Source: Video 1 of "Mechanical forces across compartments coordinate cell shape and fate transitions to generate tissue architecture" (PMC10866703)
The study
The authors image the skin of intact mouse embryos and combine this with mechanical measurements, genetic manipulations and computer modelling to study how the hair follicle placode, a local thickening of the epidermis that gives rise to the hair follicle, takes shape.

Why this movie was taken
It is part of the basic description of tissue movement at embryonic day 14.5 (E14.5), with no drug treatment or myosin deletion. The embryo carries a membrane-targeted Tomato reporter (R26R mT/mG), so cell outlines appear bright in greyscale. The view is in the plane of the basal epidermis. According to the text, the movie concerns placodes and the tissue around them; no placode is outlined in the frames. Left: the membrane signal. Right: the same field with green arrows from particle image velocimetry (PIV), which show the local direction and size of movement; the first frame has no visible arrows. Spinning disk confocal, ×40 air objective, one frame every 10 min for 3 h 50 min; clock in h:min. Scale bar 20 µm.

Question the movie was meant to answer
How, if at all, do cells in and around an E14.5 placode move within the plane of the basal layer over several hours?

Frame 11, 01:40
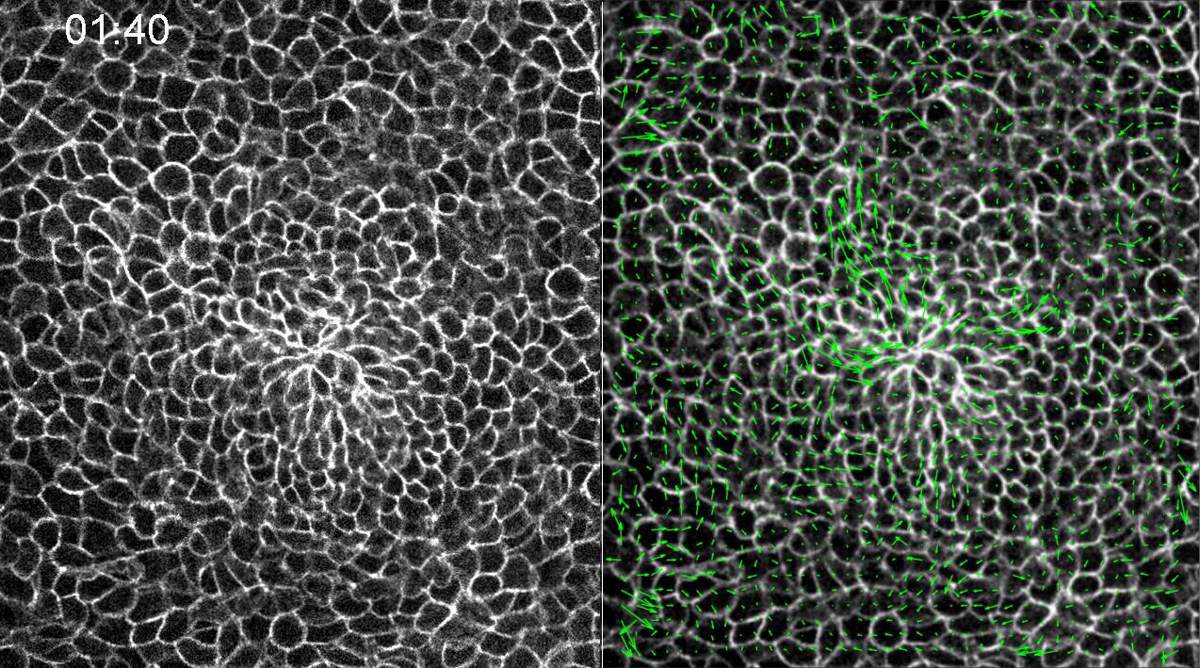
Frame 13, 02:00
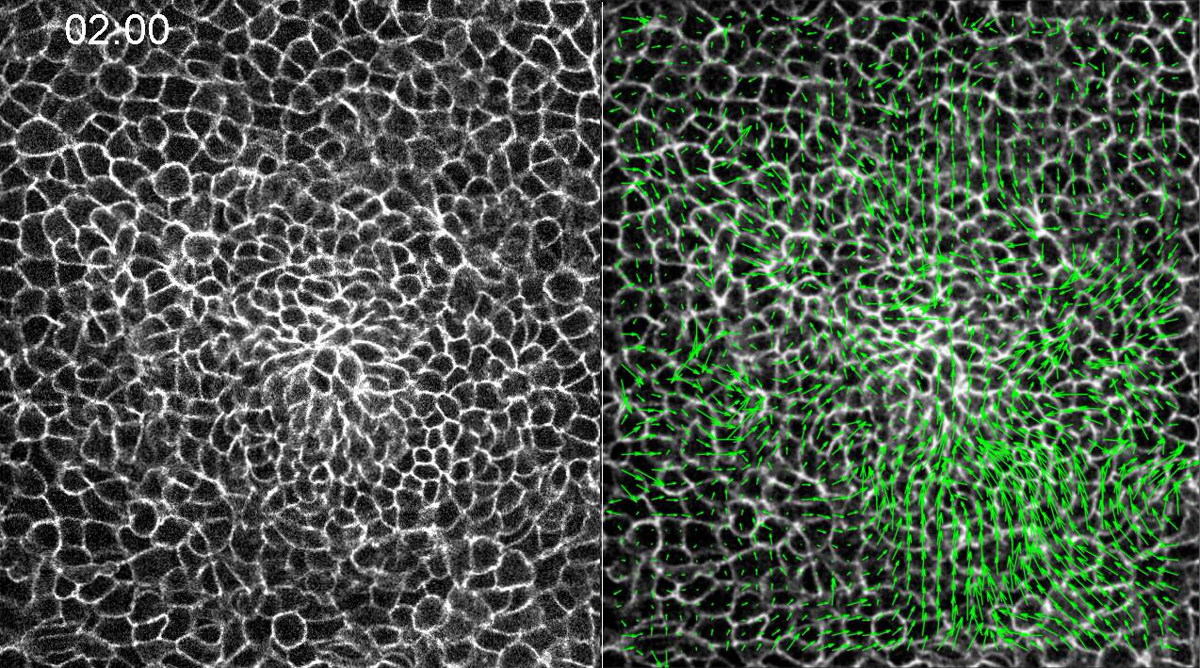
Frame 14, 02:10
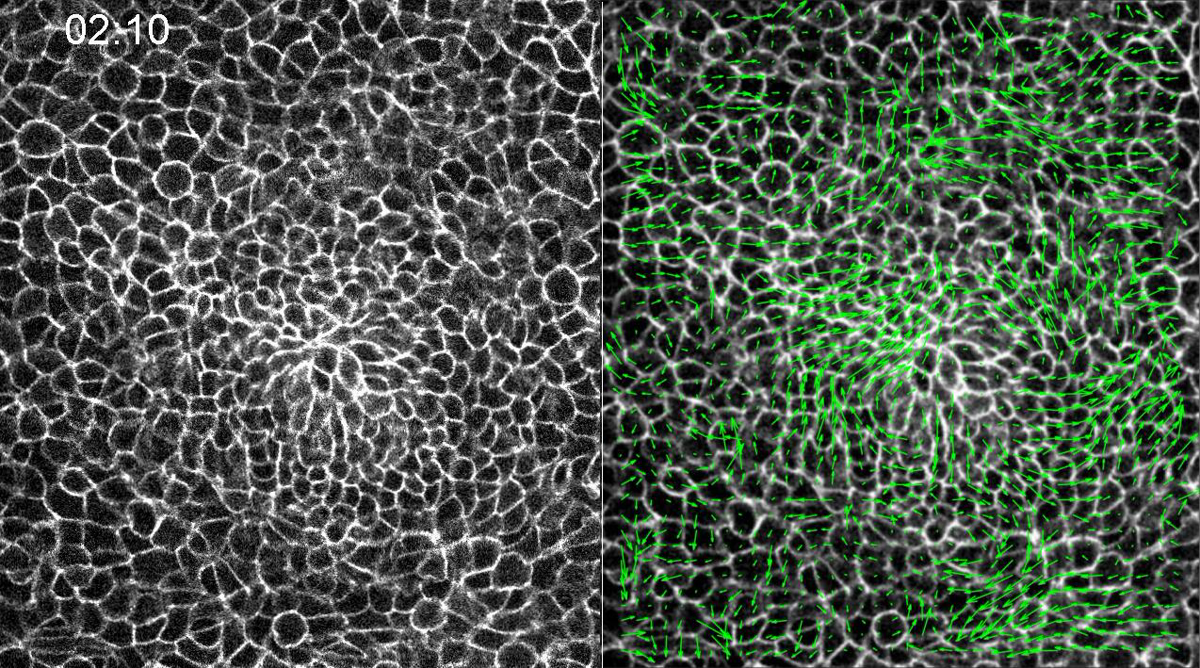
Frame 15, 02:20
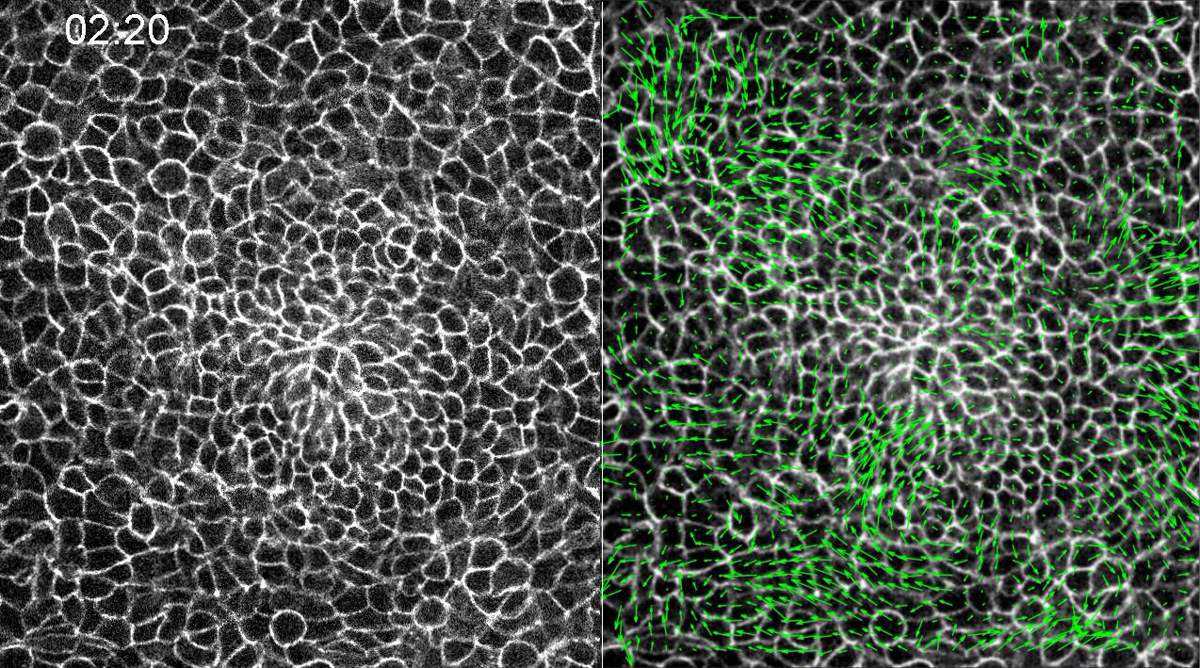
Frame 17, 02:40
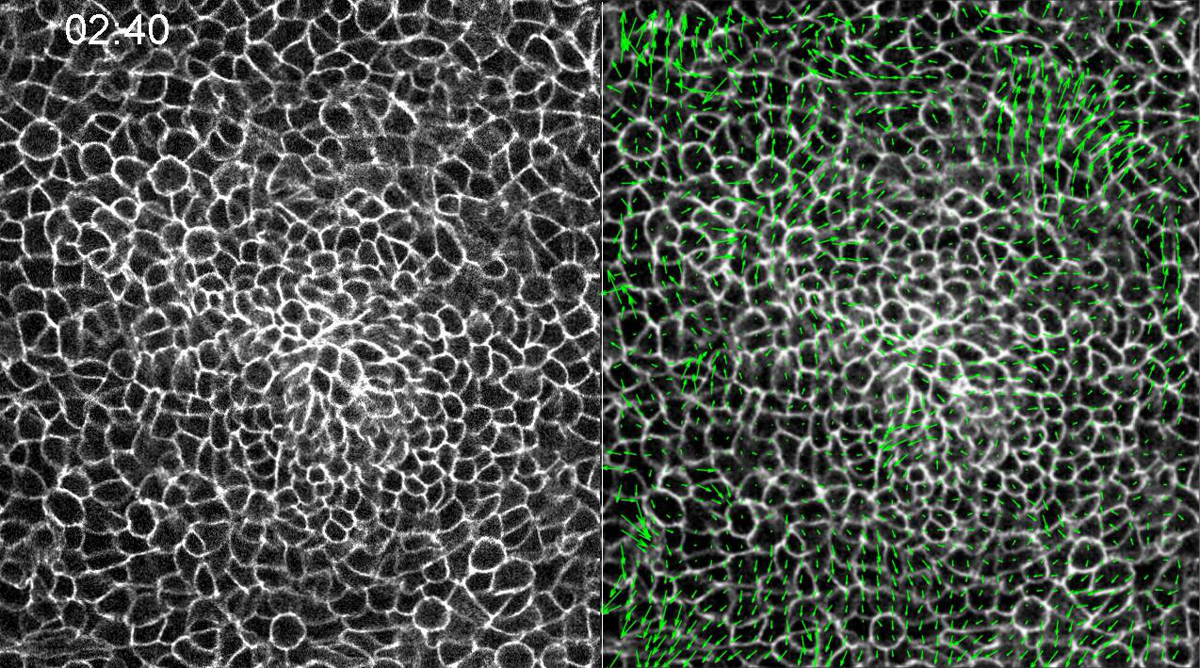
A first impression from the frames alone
Rounded cells accumulate and do not divide after an early period of normal division. Seen: three cells outside the placode, and probably one at its margin, divide between 00:00 and 00:40. At least eight cells that round up after about 01:20 are still round at 03:50, some for more than two hours, with no division seen among them. Established: epithelial cells round for mitosis and normally finish well within such a time, and light exposure can prolong mitosis. Inference: mitotic entry continues while exit stalls. This could be light or mounting stress, a checkpoint response, or crowding that hinders rounding or division. Membranes alone do not prove these cells are mitotic. If stress is the cause, it also affects how the fading tissue flow should be read.

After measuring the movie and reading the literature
Rounded skin cells stall during embryo imaging
In this movie of skin in an isolated mouse embryo, 14 cells that round up after about an hour are not seen to divide, and four of them stay round for about two hours or more; a second embryo with labelled chromosomes shows stalled division too, but the cause was not tested.

The cause was not tested: there is no oxygen, light-dose or unimaged control. What follows separates what is seen from what is inferred.

Epithelial cells round up to divide. Of seven cells already round at the start, two clearly furrow by 00:40, one probably divides, and four leave the plane unseen. From about 01:00 new cells round. Linking every segmented round profile, then discarding two polygonal cells, leaves 14 late tracks; none shows a furrow and 13 are round or roundish at or near the end. Most had been round for less than 90 minutes, so the strong evidence is four cells that stay round for about 130-160 minutes. Crops show the same cells throughout. One further cell loses its shape ambiguously after about 90 minutes. The observation is confirmed for these cells, not for the whole tissue.

Membranes cannot show chromosomes, so I used the histone movies of other embryos. At E14.5, six of nine figures that can be read to the end stay unseparated for 70-80 minutes; one probably separates and two are unclear. Many marked figures were lost in a depth shift. At E15.5 cells do divide, but four daughter pairs stay condensed for about 50 minutes or more, and interphase chromatin becomes rim-like while membrane sharpness falls, so better focus is not the reason. In the E15.5 membrane movie several cells divide after 50-80 minutes of roundness, so division is slow there, not blocked.

The inference is a stressed preparation. Anoxic worm embryos lack anaphases, and deprived mammalian cells compact their chromatin; these embryos were whole and immersed. Three measurements oppose a simple energy failure: E14.5 chromatin texture is flat, one E14.5 figure probably separates, and tissue motion rebounds at 02:00 after cells have begun to stall. Strong light also prolongs mitosis, so hypoxia and light damage remain unresolved. Crowding is unlikely because stalled cells are scattered.

I found no report of this in the source passages, Figs 2 and 5, or Extended Data Figs 2 and 6. The authors told reviewers that embryo viability prevented longer imaging. Their Ki67 and explant mitosis counts come from fixed tissue and are unaffected. The modest lesson is to treat late flow, and live mitotic figures counted as completed divisions, with care. The nearest opened work is the anoxia study in worms; what remains new is only the description in mouse embryo skin.

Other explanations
Phototoxicity (about 30% as main cause): for, strong 488 nm light prolongs mitosis and delays chromosome alignment. Against: main movie uses a red reporter every 10 min with no visible bleaching. Light dose unknown; not separable from hypoxia.
Slow mitosis without true arrest (about 15%): for, early E15.5 cells take at least 50-80 min round before dividing, so only the 4-5 main-movie cells beyond about 100 min are informative. Against: those 130-160 min cells, and daughters that stay condensed.
Cooling, medium or osmotic stress (about 10%): chamber stated 37 °C, 5% CO2; true sample temperature unknown.
Round cells not mitotic (about 5%): H2B shows condensed chromosomes in round outlines, but in a different embryo. Turnover of different cells is excluded for the tracked cells.
Crowding or placode mechanics (about 3%): stalled cells are scattered through the field, segmented area steady.

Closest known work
Nearest opened: PMC1343549: 30 min anoxia in C. elegans embryos gives interphase, prophase and metaphase arrest, no anaphase, condensed interphase chromatin; cites similar arrest in Drosophila. Same: cells halted before anaphase. Different: oxygen was controlled there, not here; organism. Left as new: only the description of stalled mitoses in live-imaged whole mouse embryo skin.
PMC4635527 (opened): oxygen and nutrient deprivation compacts chromatin in HL-1 and HeLa. Resembles the E15.5 interphase change; E14.5 does not show it clearly.
PMC10620154 (opened): strong 488 nm light prolongs mitosis in human cells, normally about 20 min in RPE1. Same outcome by another cause.
Abstract only: PMC3694102 (ATP depletion condenses chromatin); PMC12738901 (mitotic timing as phototoxicity readout); PMC6959978 and PMC6592681 (live epidermal divisions), so a normal duration for this tissue was not obtained.

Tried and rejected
Ring detector too permissive (over 80 hits per frame at the strictest threshold). Threshold count of bright mitotic figures too noisy to use. Edge cells dropped because padding mirrors the image. Scale bar contaminated by bright membrane, so motion is in pixels. Snapping to authors' asterisks mis-centred several figures in both histone movies; only readable ones are counted. Two automatic late tracks were polygonal cells. Rejected claims: chromatin compaction at E14.5 (flat); E15.5 membrane movie as a repeat (late cells seen for at most about 70 min).

